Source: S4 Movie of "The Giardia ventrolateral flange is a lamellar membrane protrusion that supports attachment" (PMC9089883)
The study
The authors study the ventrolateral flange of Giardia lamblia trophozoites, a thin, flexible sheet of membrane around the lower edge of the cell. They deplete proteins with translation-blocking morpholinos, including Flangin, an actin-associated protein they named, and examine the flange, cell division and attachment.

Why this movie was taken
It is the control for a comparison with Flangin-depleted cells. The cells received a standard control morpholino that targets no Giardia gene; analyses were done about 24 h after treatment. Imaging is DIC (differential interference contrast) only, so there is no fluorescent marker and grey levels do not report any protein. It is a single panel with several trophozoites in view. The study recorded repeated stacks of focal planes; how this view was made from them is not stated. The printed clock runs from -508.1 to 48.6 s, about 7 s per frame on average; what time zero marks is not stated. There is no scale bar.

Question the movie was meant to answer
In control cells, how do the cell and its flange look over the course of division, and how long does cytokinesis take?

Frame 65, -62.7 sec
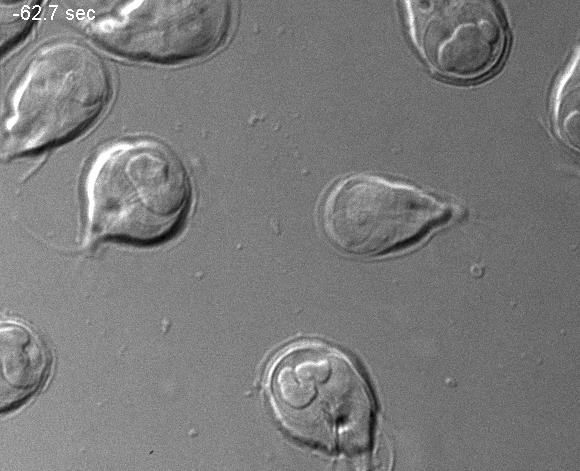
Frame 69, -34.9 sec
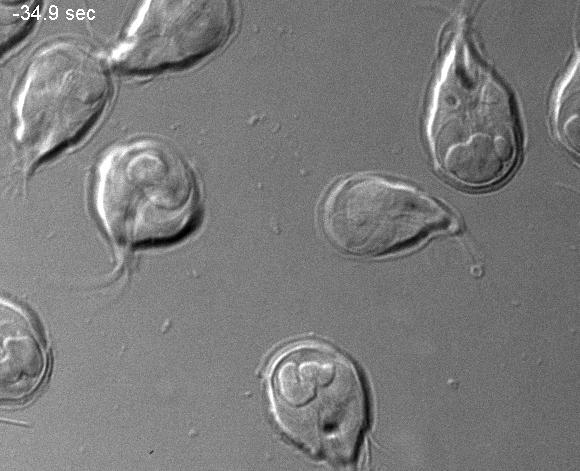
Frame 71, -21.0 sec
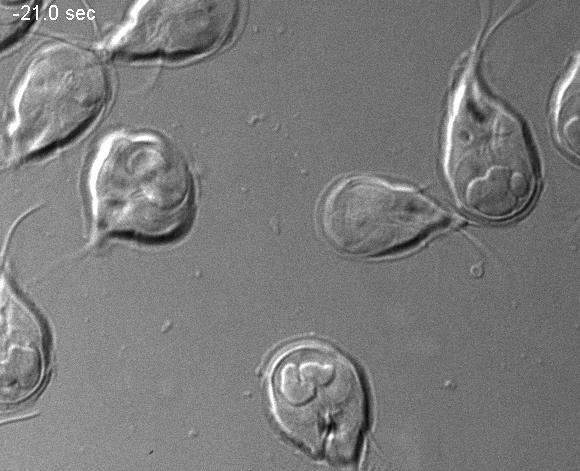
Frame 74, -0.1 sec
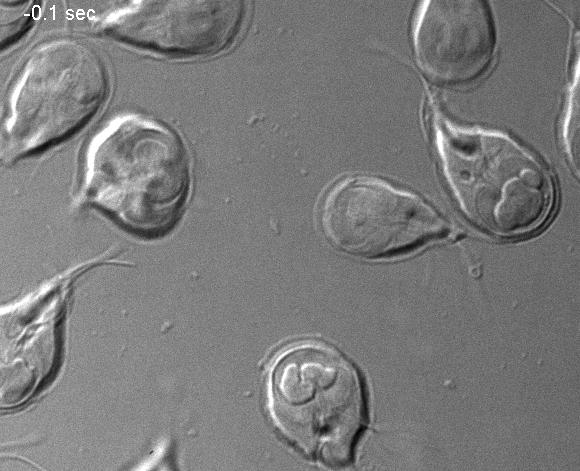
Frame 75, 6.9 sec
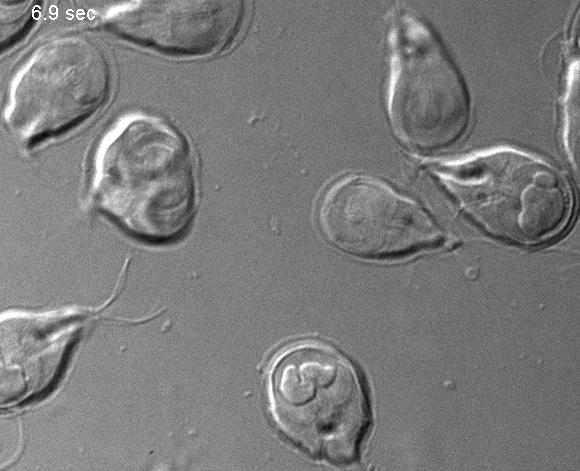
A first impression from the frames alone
The divider's closed internal oval opens stepwise into a loop and arc, then appears as two side-by-side sets of arcs, all before any cleft. Seen: the oval is closed at -83.6 s and, per the notes, notched by -69.7 s. It is a rounder loop with a curved line at -62.7 s and an S-shaped pair of bands by -34.9 s. At 6.9 s two nested sets of arcs flank the cell axis. The body turns only modestly after -62.7 s. Known: the parental disc is dismantled in mitosis and daughter discs are built. Inference: the oval may be the bare area or an adhesion patch of the parental disc. Its opening could be the visible release of that disc, exposing or repositioning daughter discs that already exist, since tens of seconds seems short for building them. A visible precursor about 75-85 s before furrowing would help predict cleavage in unlabelled cells.

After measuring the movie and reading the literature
Giardia's belly-side oval breaks up before cleavage
In one filmed control cell, about a minute before Giardia began to pinch in two, the oval outline on its belly side dented and broke into curved bands, which fits, but does not prove, the already described opening of the mother's suction disc before division.

First the limits. The test that would settle this, a disc or membrane marker or raw focal stacks, does not exist for this movie. The sequence is seen in 1 of 1 dividing control cells. Among other movies able to test it, 1 of 2 shows it: S7, a Flangin mutant, does; S5, Flangin-depleted, does not, since a small ring persists while the body furrows. S2 opens with cytokinesis already starting, and S1 is too late.

Giardia clings to surfaces with a microtubule disc on its belly side. In division the mother's disc is taken apart and two new ones are made. In this unlabelled movie one attached cell carries a large oval outline in its anterior half, and the question was whether it opens before the cell cleaves.

By eye it does. A dent appears on the anterior edge at frames 61-64, while the cell holds its heading and its likeness to frame 58 slides from 0.96 to 0.81. At frames 66-69 the outline is an S of loop and arc; at 75-76 two sets of arcs flank the axis as the cleft forms. The lead is about 50-70 s, or about 100 s from the first dent. One undivided neighbour keeps its outline.

Some measurements weaken this. The loop and arc at frame 65 is largely the look of that heading, already present at frames 44-50. The cell turned about 40 degrees by eye, which is not modest. Correlation at similar headings falls to 0.51-0.55, but intact frames also fall as low as 0.72 among themselves, a smaller patch gives 0.74-0.79 for frames 73 and 69 against 58, and templates from frames 44-49 do not separate intact from broken frames. The divider's interior also loses sharpness late, from 65 to 46, while neighbours do not, as lifting off the glass could cause.

The likeliest reading, about 0.55, is the parental disc opening, with the oval its bare area or rim. This is inference. Lifting or bulging of the ventral membrane is the main rival. The nearest paper opened is the source itself: S4 Fig shows the bare area growing and says the disc opens and disassembles to let the furrow proceed. Daughter discs assembling in telophase, before the parental disc goes, are in a review. Fig 4 and S4 Fig were viewed; Fig 1 was read only by legend. Earlier live-imaging papers could not be opened. What remains is a label-free glimpse of a known event with a rough lead time in one control cell.

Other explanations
1) Heading-dependent DIC contrast or tilt. Contributes to the frame-65 look (about 0.8). As the whole explanation about 0.1: a decline at fixed heading occurs in frames 58-64, but NCC with templates 44-49 does not separate intact from broken frames.
2) The ventral membrane detaches and the body lifts or contracts, with the disc dismantled earlier. About 0.25. For: body-edge humps at frames 70-72, late interior blur, detachment precedes daughters swimming apart in the paper. Against: nothing decisive.
3) Plane choice in the stack-derived view. About 0.1. Against: two neighbours stay equally sharp; for: interior of this cell loses gradient energy, and stacks are not available.
4) The late paired arcs may be nuclei or daughter body edges rather than discs. Not separable here.

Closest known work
Nearest opened: PMC9089883 (source). Same: bare area grows and the disc opens before furrowing. Differs: fixed tubulin staining, no DIC oval or lead time. What is left as new is only a label-free view of this with a rough lead in one cell.
PMC8986099 (opened): disc dismantled in mitosis, new discs appear in early cytokinesis; DAAP1 on the disc through telophase, on nascent discs by mid cytokinesis.
PMC4931700 (opened): two dorsal daughter discs assemble in telophase, parental disc disassembled later.
PMC3243723 (opened): raises daughter disc assembly and parental disassembly as questions, no timing.
Not read: Tumova 2007 (cited); PMC5530689 (Hardin 2017) and PMC3076823 (tried as Paredez 2011) are not in the open collection. These may already show the same live sequence.

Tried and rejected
Segmentation by local variance merged the divider with neighbours; a second attempt gave unstable solidity, 0.83-0.96 (leaving out frame 44), so no automatic cleft onset is claimed. NCC against frames 44-50 is low for all later frames, intact ones included, because DIC contrast changes with heading; it neither supports nor refutes opening. The undivided cell also gives 0.58-0.67 in the sampled frames 14-60, when it had turned or moved, so a low NCC alone is not opening. Dropped from the first version: calling the loss 'irreversible' by NCC, and support at 0.7. Needed but not possible here: single-plane stacks, a disc or membrane marker, contact imaging, and many control dividers.

